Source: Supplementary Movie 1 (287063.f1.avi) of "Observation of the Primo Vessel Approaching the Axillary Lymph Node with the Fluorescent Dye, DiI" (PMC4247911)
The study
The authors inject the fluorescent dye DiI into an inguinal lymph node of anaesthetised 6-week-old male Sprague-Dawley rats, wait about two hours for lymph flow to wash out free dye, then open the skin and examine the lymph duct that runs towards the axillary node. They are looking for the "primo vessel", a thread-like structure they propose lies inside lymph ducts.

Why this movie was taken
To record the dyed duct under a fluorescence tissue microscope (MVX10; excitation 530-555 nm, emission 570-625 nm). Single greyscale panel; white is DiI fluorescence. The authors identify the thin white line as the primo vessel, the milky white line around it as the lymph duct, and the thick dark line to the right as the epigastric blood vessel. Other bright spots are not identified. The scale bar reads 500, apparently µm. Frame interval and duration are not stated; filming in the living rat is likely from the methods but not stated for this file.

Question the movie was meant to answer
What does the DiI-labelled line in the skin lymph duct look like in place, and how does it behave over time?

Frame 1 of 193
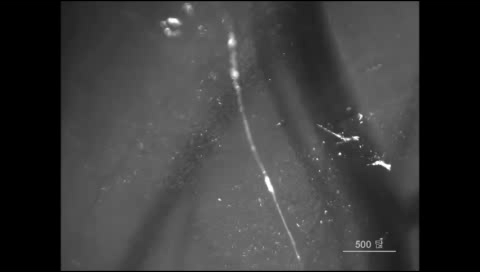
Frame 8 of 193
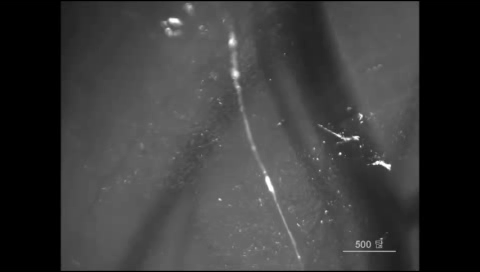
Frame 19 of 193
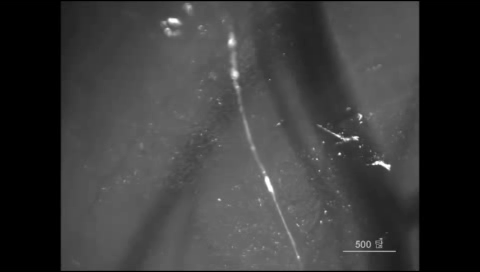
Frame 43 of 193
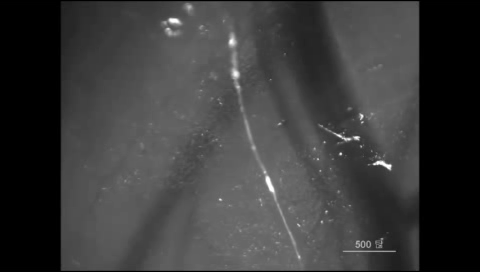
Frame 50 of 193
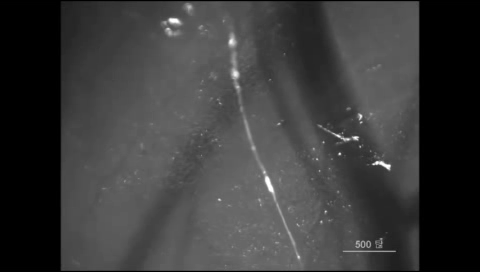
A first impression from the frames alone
The strand switches between two stable resting positions, with no change of pace as it passes the old one. The spindle stays within about one sheet pixel of its start through most of frames 1-87, slides about 45-50 µm toward the first swelling by frame 95-98, then returns and settles about 70 µm beyond its start. Read from the contact sheets, its distance from the final place falls roughly by half every 12-15 frames from about frame 109 onward. It passes the old position near frame 115 with no visible kink in that curve. This looks like one relaxation toward a new equilibrium, not recoil followed by a second process. If the tissue had already been slowly relaxing at the start, creep should have been visible earlier, but the strand was steady. Inference: something held it in the first state and was released by the event, such as tonic duct contraction, a changed valve or flow state, or a stuck point on the wall letting go.

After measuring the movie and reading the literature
Dyed lymph-duct strand overshoots its old resting place
In the one event of the one movie, a dyed thread in a rat skin lymph duct jerks up the image, glides back and comes to rest up to about 0.08 mm beyond where it began; this is probably one ordinary lymph-duct contraction, and a switch between two stable positions is not shown.

The movie holds one event, so nothing here can show that a strand 'switches' between two stable places. What is seen is a single overshoot. All 7 tracked features end beyond their start, by 13 to 75 µm, while none of 4 tissue specks does. Before the event none of the 6 features tested creeps towards its final place; two drift about 2 µm the other way.

The first reader's no-kink claim holds for part of the strand. Spindle, the bead above it, mid-bead and bead 3 pass their old positions with no change of rate; the end bead's test is too loose to count. The two swellings slow after passing theirs, with ratios of 0.62 and 0.30, both below their null ranges. For the mean of three lower beads an injected slowing to 0.6 is detected and a pause of about 3 frames or more is unlikely. One relaxation therefore describes the lower strand but not the top.

Nor was the strand quiet until frame 87: its lower end bows up to 34 µm sideways from frame 71. The shift is not rigid. During the jerk, only the stretch between the swellings shortens, by 26-31% in six trackings, and the four stretches below bead 3 are pulled longer by 3-9%. Afterwards the upper two stretches are about 40 µm longer than at the start, more than half of the spindle's offset. Most of that is in the stretch just below the one that shortened.

A phasic contraction of the duct is the likeliest driver, with the strand pulled along. Why the rest place changed is untested: lost tone or more filling in the upper duct fits, and so does a changed pull from below the field, where movement began first. The return is earlier at the top than at the spindle, which does not follow the onset order, so I do not claim a travelling wave. Wall, diameter and real time are not measurable here.

The source paper says only that the video 'shows movement'. All four figures were opened; Figure 1(b) shows approximately the second state of this field and may be a late frame. The nearest paper opened, PMC7125298, states axial motion of pumping lymphatics without data. What is left as new is one tracked event with a shifted end point, in one animal.

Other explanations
1. Two stable positions with a switch (first reader). For: no creep towards the new place in 6 of 6 features tested; flat for 30 frames after. Against: 1 transition, no return; graded shifts in 7 of 7; pace change in 2 of 7. 10% as stated.
2. One stuck point on the wall letting go. For: a lasting shift larger below the top. Against: a single release should give one step and near-uniform shift below; the shift is gained over several stretches (16, 24 and 16 µm in the first three). 10-15%.
3. Changed pull, filling or valve state outside the field. For: lower end bows at frame 71, 20 frames earlier; end bead finishes +61 µm towards the lower edge; lowest stretch 2% shorter. Against: little specific. Not separable from the best account. 30% as main cause of the offset.
4. Recoil plus a second slow process. For: swellings 1 and 2 slow past the old position; swelling 2 prefers two exponentials (rms 1.98 against 2.65). Against: 4 informative features show no break. 20%, and only for the upper duct.
5. Stage, breathing or whole-tissue movement. Excluded for the event: 4 specks stay within 2.6 µm after removing shared jitter (up to 7 µm).
6. Compression hiding slow motion. Sub-pixel jitters and the bow at 71 were recorded; creep below about 2 µm could be hidden.
7. Contraction of the thread itself. Not excluded, as wall and thread are not separated. 5-10%.

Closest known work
Nearest: PMC7125298 (opened), rat tail collecting lymphatics. It states 'significant axial motion of isolated lymphangions' in situ and ex vivo over the pumping cycle (data not shown), argues axial stretch changes over the cycle, and finds axial actin near valves. Same: lengthwise motion with contraction. Left as new: tracks along one duct in place, and a rest position shifted after one event (1 of 1).
PMC12148206 (passages): rat mesenteric vessels; waves in either direction, fast systole, slower diastole; diameter maps, not axial position.
PMC4785392 (passages): mouse flank vessel, tracer in inguinal node; phasic and tonic signal, nothing on axial rest position in the passages read.
PMC4791497 (passages): same rat duct; 'mobile floating threadlike structure', no motion measurement in the passages read.
PMC3673341 (passages): same duct, Alcian blue; thread said to be unattached.
PMC3703348 (abstract only): rabbit; thread adhered to the lymph vessel.

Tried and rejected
- 'One pace everywhere': rejected; 2 of 7 features slow past the old position.
- 'The stretch that shortened is the one that lengthened': only partly true; most extension is in the neighbouring stretch.
- 'Upward travelling wave': onset order is suggestive, return order does not follow it.
- Tracking error at the swellings, which change shape: repeated with other template sizes and backward from the last frame; lengths agree, and tracks close within 0.5-7.3 µm.
- Drift or splices: specks still; no exact duplicate frames, but near-duplicates.
- Duct wall in averaged and difference images: not resolvable.
- Free break scans picked the fit's edges or late plateau in most beads, so were not used.

